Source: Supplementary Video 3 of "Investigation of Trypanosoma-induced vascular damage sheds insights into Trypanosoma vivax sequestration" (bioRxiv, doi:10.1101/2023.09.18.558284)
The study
The authors infect C57BL/6 mice with one of three African trypanosome species (T. brucei, T. congolense or T. vivax), image the vessels of several organs, and compare vascular changes and parasite behaviour.

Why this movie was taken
It is part of the basic description of T. vivax (strain Y486) inside host vessels. It is intravital spinning-disc microscopy through a glass window over the pancreas of an anaesthetised, infected mouse. Blood flow was blocked by capillary ligation. The mouse was injected intravenously with 70 kDa FITC-Dextran, which fills the vessel lumen, so parasite bodies are seen by contrast against it, and with Hoechst 33342, which labels nuclei. The file is one greyscale panel without labels; it appears to show the FITC-Dextran signal (bright vessel), though the channel is not stated. Ten frames at 5 frames per second, so about 2 s if every frame is kept. No scale bar; day of infection not given.

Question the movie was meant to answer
With blood flow stopped, how do T. vivax parasites in the vessel behave, and do they change position?

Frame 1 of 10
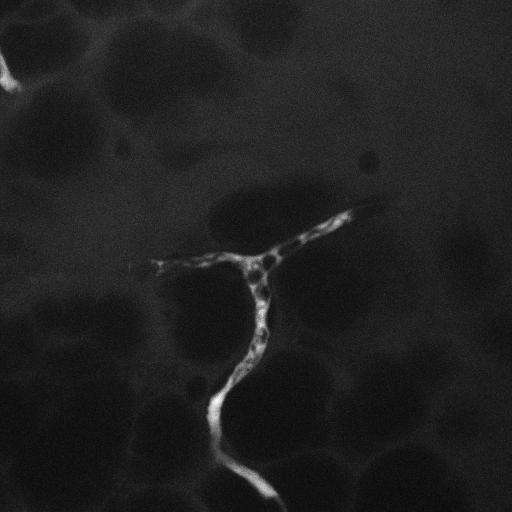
The system is a branching pancreatic capillary holding plasma, blood cells and T. vivax. Normally, pressure-driven flow pushes plasma and deformable red cells through such a vessel, nearly in single file, and would tend to sweep along any parasite that is not holding on. Trypanosomes also swim: in work on parasites in blood, a flagellum attached along the slender body sends bending waves, usually from its tip backward, that pull the cell along (PMC4752354). Ligation removes the flow, so the test is whether the parasites hold station, beat in place or travel by their own power.

The endothelium is holding most of the 70 kDa dextran, since the lumen is several times brighter than its surroundings. The tissue between the large dye-free profiles, probably acini or fat cells, carries a weak haze that could be out-of-focus light, autofluorescence or some leaked dextran, so barrier function cannot be judged. Inside, cells exclude dextran and appear as shadows. The rounded ones lodged at the junction and just below are of similar size, nearly span the lumen and are probably blood cells. Thinner, streaky shadows along both side branches and mottling in the lower curve could be parasites, overlapping or seen obliquely, but squeezed red cells would look similar. The stretch beyond is evenly filled with plasma, with few cells resolved. One frame cannot show stasis or swimming; movement must identify the parasites.

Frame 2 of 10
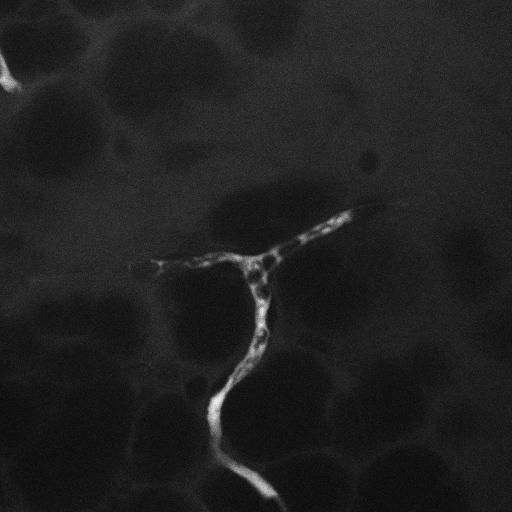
The blood column is at a standstill while slender bodies within it keep moving, which is what live trypanosomes in a flow-arrested capillary should do. The rounded cells at and below the junction hold their places over about 0.2 s, and the plasma boundaries in both side branches barely shift, so ligation has removed bulk flow here, at least over this interval.

Against that fixed background, the narrow shadows in the right branch rearrange: the long oblique streaks become shorter gaps between beads of dextran. The shadows beside the bulging wall of the descending vessel also change outline, and those in the left branch do so more subtly. Passive drift would have carried neighbouring blood cells too, so these are probably T. vivax bending by flagellar beating and displacing plasma locally. Bloodstream trypanosomes generally beat several times per second or faster, so one interval may span more than one stroke, and wave direction cannot be read. No parasite has clearly travelled along the vessel yet.

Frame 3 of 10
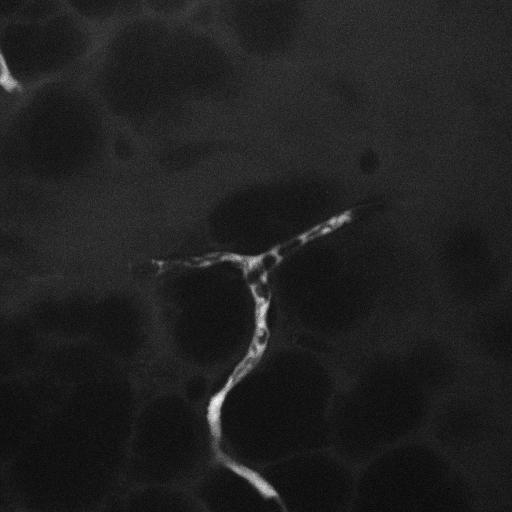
The most active spot is now the junction and the lumen just below it, where something is reshaping the plasma between the lodged cells while the column as a whole stays put. The rounded cell at the mouth of the right branch keeps its place. Below it, the two separate shadows become broader and less round, the plasma between them is displaced, and dextran fills the formerly mottled junction more evenly. Flow would have shifted the neighbouring cell and the plasma boundaries too, so the force is local. A slender T. vivax that threaded the junction has probably moved out of the optical section, pressing on soft blood cells as it went. The two deforming shadows match the fixed cell in size, so red cells being pushed is a good reading, although a folded parasite would look similar.

At the bulging wall, the irregular shadow resolves into a compact profile rimmed by plasma, consistent with a parasite bending or turning through the focal plane. Streaks in the side branches change only slightly. Activity is repositioning bodies locally, but no parasite can yet be followed travelling along the vessel.

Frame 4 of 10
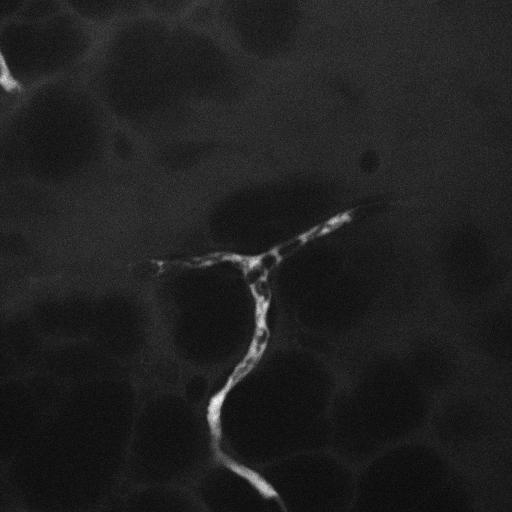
Most parasites seem to keep working in place: bodies bend and turn, but the column does not advance. Just below the junction, the upper shadow now lies as a clearer oblique bar across the vessel, and the bead of plasma beside it is squeezed. The shadow beneath it partly fills with signal, as if that body had tilted or moved partly out of the focal plane. The rounded cell at the mouth of the right branch stays put, so a local push, probably from a beating T. vivax, still explains this better than residual flow.

In the right branch, the long dye-free segment stays fixed and nearly fills the lumen, probably squeezed red cells acting as a plug. Beyond it, plasma beads alternate between opposite walls with oblique shadows between them, as expected if a sinuous body weaves through the lumen. The profile at the bulging wall also changes outline without leaving.

The left branch behaves differently. Its beads and shadows have crept toward the junction in each of the three intervals so far, by about a quarter of a rounded-cell width in 0.6 s, between fixed plasma landmarks. This could be slow progress of a body or a bending wave running along one, so travel is not yet established.

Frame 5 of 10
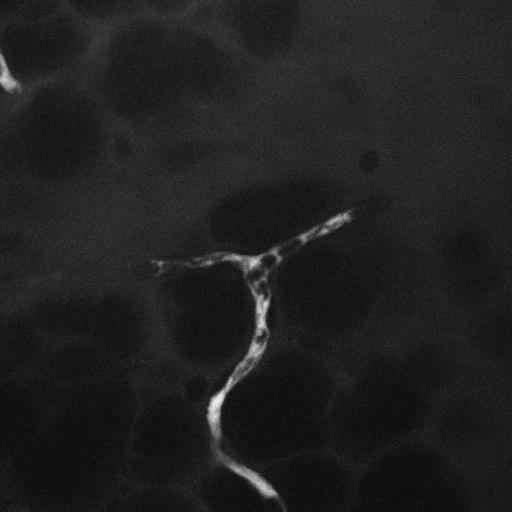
The bodies below the junction keep changing shape without advancing, as expected if parasites beat among soft cells in a confined, stagnant column. The oblique bar breaks into an irregular profile with a hazier margin, and plasma pushes in between it and the lower shadow along one wall. The lower shadow narrows and its far end draws back slightly toward the junction on its inner side, while its interior stays partly filled with signal. A T. vivax bending or rolling through the focal plane would do this, and so would a parasite pressing on a soft red cell.

At the bulging wall, the dye-free profile shortens: its lower extension disappears and plasma occupies that space, so this body has probably curled or tilted while staying in the same pocket. Beyond the plug in the right branch, the beads and the oblique shadow between them keep their order and edge slightly toward the junction. The pattern in the left branch also creeps the same way again. The plug and the rounded cell at the branch mouth remain fixed, so bulk flow is still absent. Slow travel of a parasite and a bending wave passing along a stationary one remain hard to separate.

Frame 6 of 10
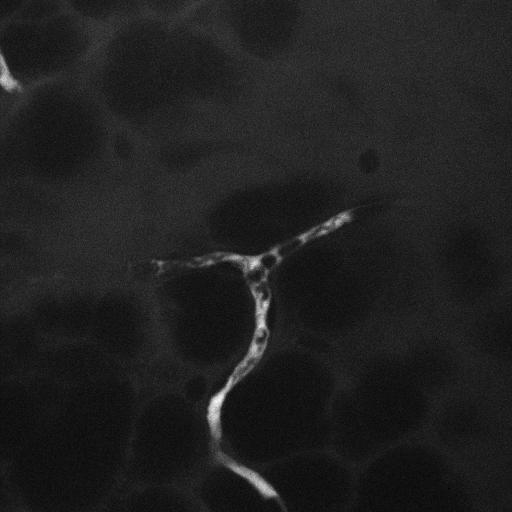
The lower body below the junction probably starts to uncurl down the vessel, while the column around it stays still. Its shadow becomes hooked around a tongue of dextran that pushes in from the opposite side of the lumen, and its inner edge reaches further from the junction, by about a third of a rounded-cell width. Its tip against the wall hardly moves. The upper shadow broadens across the vessel but stays at its level. A long, flexible T. vivax pushing between plasma and endothelium would do this. A round red cell would not hook on its own, though a neighbouring parasite could deform it. The shift is small enough to be a bend rather than the start of travel.

At the bulging wall, a faint lower extension reappears beneath the profile in the same pocket, so the shortening seen before was reversible. In the right branch, the merged dextran separates into beads again, consistent with continued beating, whereas the left branch changes little and its creep toward the junction nearly pauses. The dye-free plug and the rounded cell at the right branch mouth remain fixed, which argues against returning flow.

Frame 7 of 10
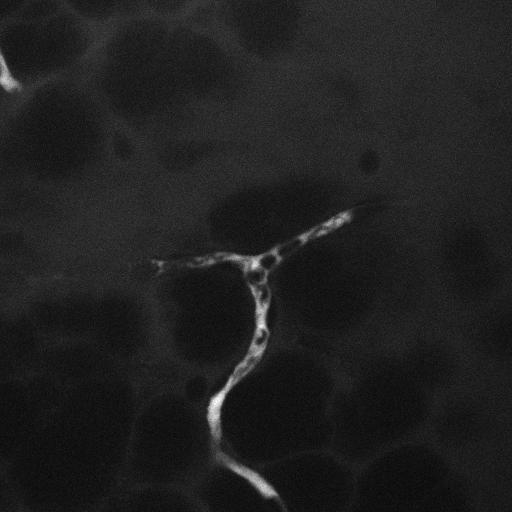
The body that began to uncurl down the vessel keeps extending, more slowly. Its far end lies about a fifth of a rounded-cell width further along the same wall, and it stays bent around the tongue of dextran. Continuing in the same direction argues a little against a simple back-and-forth stroke, but a T. vivax sliding along the wall, one straightening in place and a soft cell being drawn out would all look like this.

Just above, the broad, irregular shadow rounds up and regains a continuous rim of dextran. This could be a soft red cell springing back after a parasite stopped pressing on it, but a parasite curling up or turning end-on would look similar.

At the bulging wall, the profile lengthens obliquely within its pocket, again flexing without leaving. The right branch is nearly quiet over this interval. The left branch pattern resumes its creep and has now shifted about half a rounded-cell width toward the junction since the start. The cell at the right branch mouth and the dye-free plug are unchanged, so flow is still absent and cannot account for the creep. Slow parasite progress or a slow bending wave remains the better explanation.

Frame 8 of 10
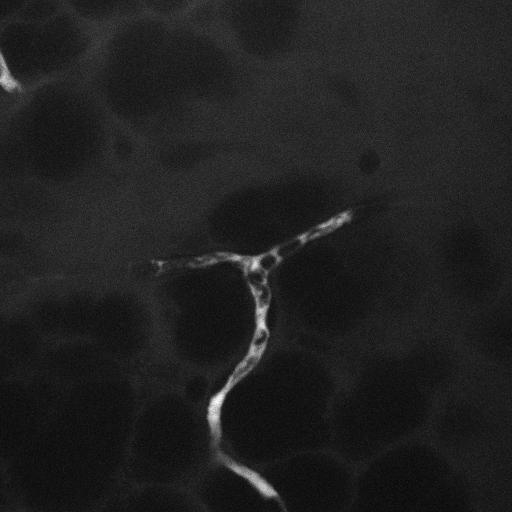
The lower body below the junction extends again along the wall, while the shape above it keeps changing in place. The far end of the lower shadow moves about another sixth of a rounded-cell width from the junction, and the shadow becomes broader and hazier. The upper shadow loses its round outline and slants across the vessel again, with a less complete rim of dextran beneath it, so the recoil of the last interval has reversed. Their paired change suggests one beating T. vivax pressing on a soft neighbour, or two parasites in contact. Repeated rounding and slanting needs continuing force, so elastic recoil of a red cell alone cannot explain it.

At the bulging wall, the profile remains an oblique oval in the same pocket and alters only modestly. In the right branch, dextran beads merge into longer strands between thin shadows, as if a slender body there were lying more nearly along the vessel axis. In the left branch, the pattern keeps its order but slides faster toward the junction, reaching about two thirds of a rounded-cell width in 1.4 s. The dye-free plug and the cell at the right branch mouth stay put, so these displacements belong to bodies inside the stagnant lumen rather than to flow.

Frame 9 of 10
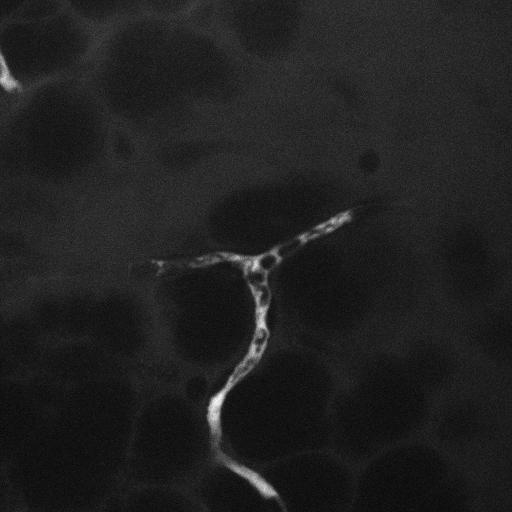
The body at the bulging wall now probably unfolds along the vessel: its compact oval becomes a chain of dye-free patches reaching further from the junction, while its upper end stays in the pocket. A T. vivax undulating through the thin optical section would show as such interrupted pieces. A lower extension was seen and lost earlier, so this looks like another swing between folded and extended postures, though a second parasite sliding in beneath it is possible.

In the left branch, the beads and the oblique shadow between them make their largest step toward the junction so far, about a fifth of a rounded-cell width, without losing their order. Below the junction, the slanted upper shadow becomes blockier across the lumen, and the lower one sharpens into a long profile that holds the extended position it had reached along the wall. In the right branch, the long dextran strands break up again into short beads and gaps, so the axial alignment of the last interval did not last. The dye-free plug and the cell at the right branch mouth hold their places, so this is activity in stagnant plasma: mostly local bending, with one slow, directed shift that could be a parasite's progress or a wave along its body.

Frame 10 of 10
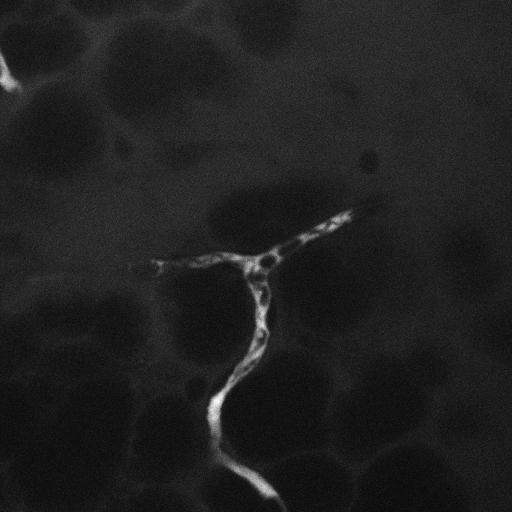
The body at the bulging wall keeps its hook while its lower part swings away, so the extension in the last frame was probably a bend rather than migration. Its upper arm still curves along the wall around a bead of dextran, as in the first frame. The patch below gives way to an oblique strip of plasma. A slender T. vivax with one part held or confined in the pocket and the rest free to beat would do this. Fine streaks farther along the narrowing vessel sharpen, so a second parasite there, or part of this one sliding on, cannot be excluded.

At the junction, the broad pool of plasma is divided by thin shadows, resembling the mottling at the start, so a slender body has probably come back into the optical section. The blocky upper shadow beneath flattens into a band across the lumen, while the long lower one barely changes and stays extended. Shadows in the right branch rearrange again beyond the unchanged plug, and the cell at the branch mouth stays put.

Over about 2 s, then, the parasites stay active without flow, and most change posture within a small territory. The exception is the left branch, where the pattern has shifted about one rounded-cell width toward the junction, always in that direction. This may be slow travel, but a bending wave along a stationary parasite, sampled slowly, could look the same.

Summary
The pancreatic capillary acts as a closed chamber. Ligation has removed the pressure that drives flow, the lumen still holds bright dextran-filled plasma, and blood cells and probable *T. vivax* share the narrow space as dye-free bodies. From 0 to 1.8 s (frames 1–10), the rounded cell at the right branch mouth and the dye-free plug beyond it stay put, so bulk flow is negligible. Other bodies change between almost every pair of frames. At the bulging wall, a hooked body keeps its upper arm in one pocket while its lower part extends and withdraws. Just below the junction, two shadows of red-cell size deform: the upper one rounds, slants and flattens, and the lower one is drawn out along the wall from 1.0 s and stays extended. Thin shadows at the junction disappear by 0.4 s and return by 1.8 s. In the right branch, beads and oblique shadows rearrange. In the left branch they slide steadily toward the junction. Such uneven motion in still plasma implies force generated inside the lumen. The flagellum, known from other work to drive trypanosome bending (PMC4752354), is the likely source, although it is not resolved here.

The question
The movie answers partly. Without flow, probable *T. vivax* remain active: they bend, curl and turn, displacing plasma and perhaps pressing on soft neighbours. Most positions change only locally: the body at the bulge extended in frame 9 and lost that extension in frame 10. Two shifts did not reverse. The lower body below the junction lengthened by about half a rounded-cell width between frames 5 and 10. The left-branch pattern moved toward the junction in every interval, about one rounded-cell width in 1.8 s, between fixed landmarks. If that cell is a red cell about 6 µm wide, this is roughly 3 µm/s, about a tenth of the 30–40 µm/s typical of another *T. vivax* strain swimming in mouse blood (PMC4752354). It could be slow travel or a wave along a stationary body: *T. vivax* can beat at 27–29 Hz (PMC4752354), so 5 frames per second can make fast waves look slow. Sustained free swimming is not seen; slow displacement is neither proven nor excluded.

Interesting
1. One body keeps its upper arm in a bulge of the vessel wall for the whole movie while its lower part moves. The parasite may be anchored to endothelium, or simply confined by the pocket. Residence is fairly clear; attachment is a guess. Longer, faster volumetric imaging with labelled parasites and endothelium could look for a fixed contact point, and restored flow would test its strength.

2. The upper body below the junction rounds and slants repeatedly, beside another changing body. In the companion ligated-vessel recording, a row of rounded cells keeps its shape while slender bodies nearby keep moving, so rounded cells in stasis need not change by themselves. Parasites may therefore deform red cells mechanically; *T. vivax* also adheres to red cells in sheep, most often by its free flagellum (PMC4884851). Confidence is low to moderate, because this body may itself be a parasite. Separate red-cell and parasite labels, plus immobilised parasites, would test it.

3. The left-branch pattern creeps in one direction, while in the right branch the order of beads is lost after 1.2 s. Either a parasite is inching along the wall or a bending wave is passing through a body that stays put. The shift is clear; its cause is unknown. Imaging at more than 100 frames per second, following the nucleus and kinetoplast with the Hoechst label, would separate body travel from wave travel.

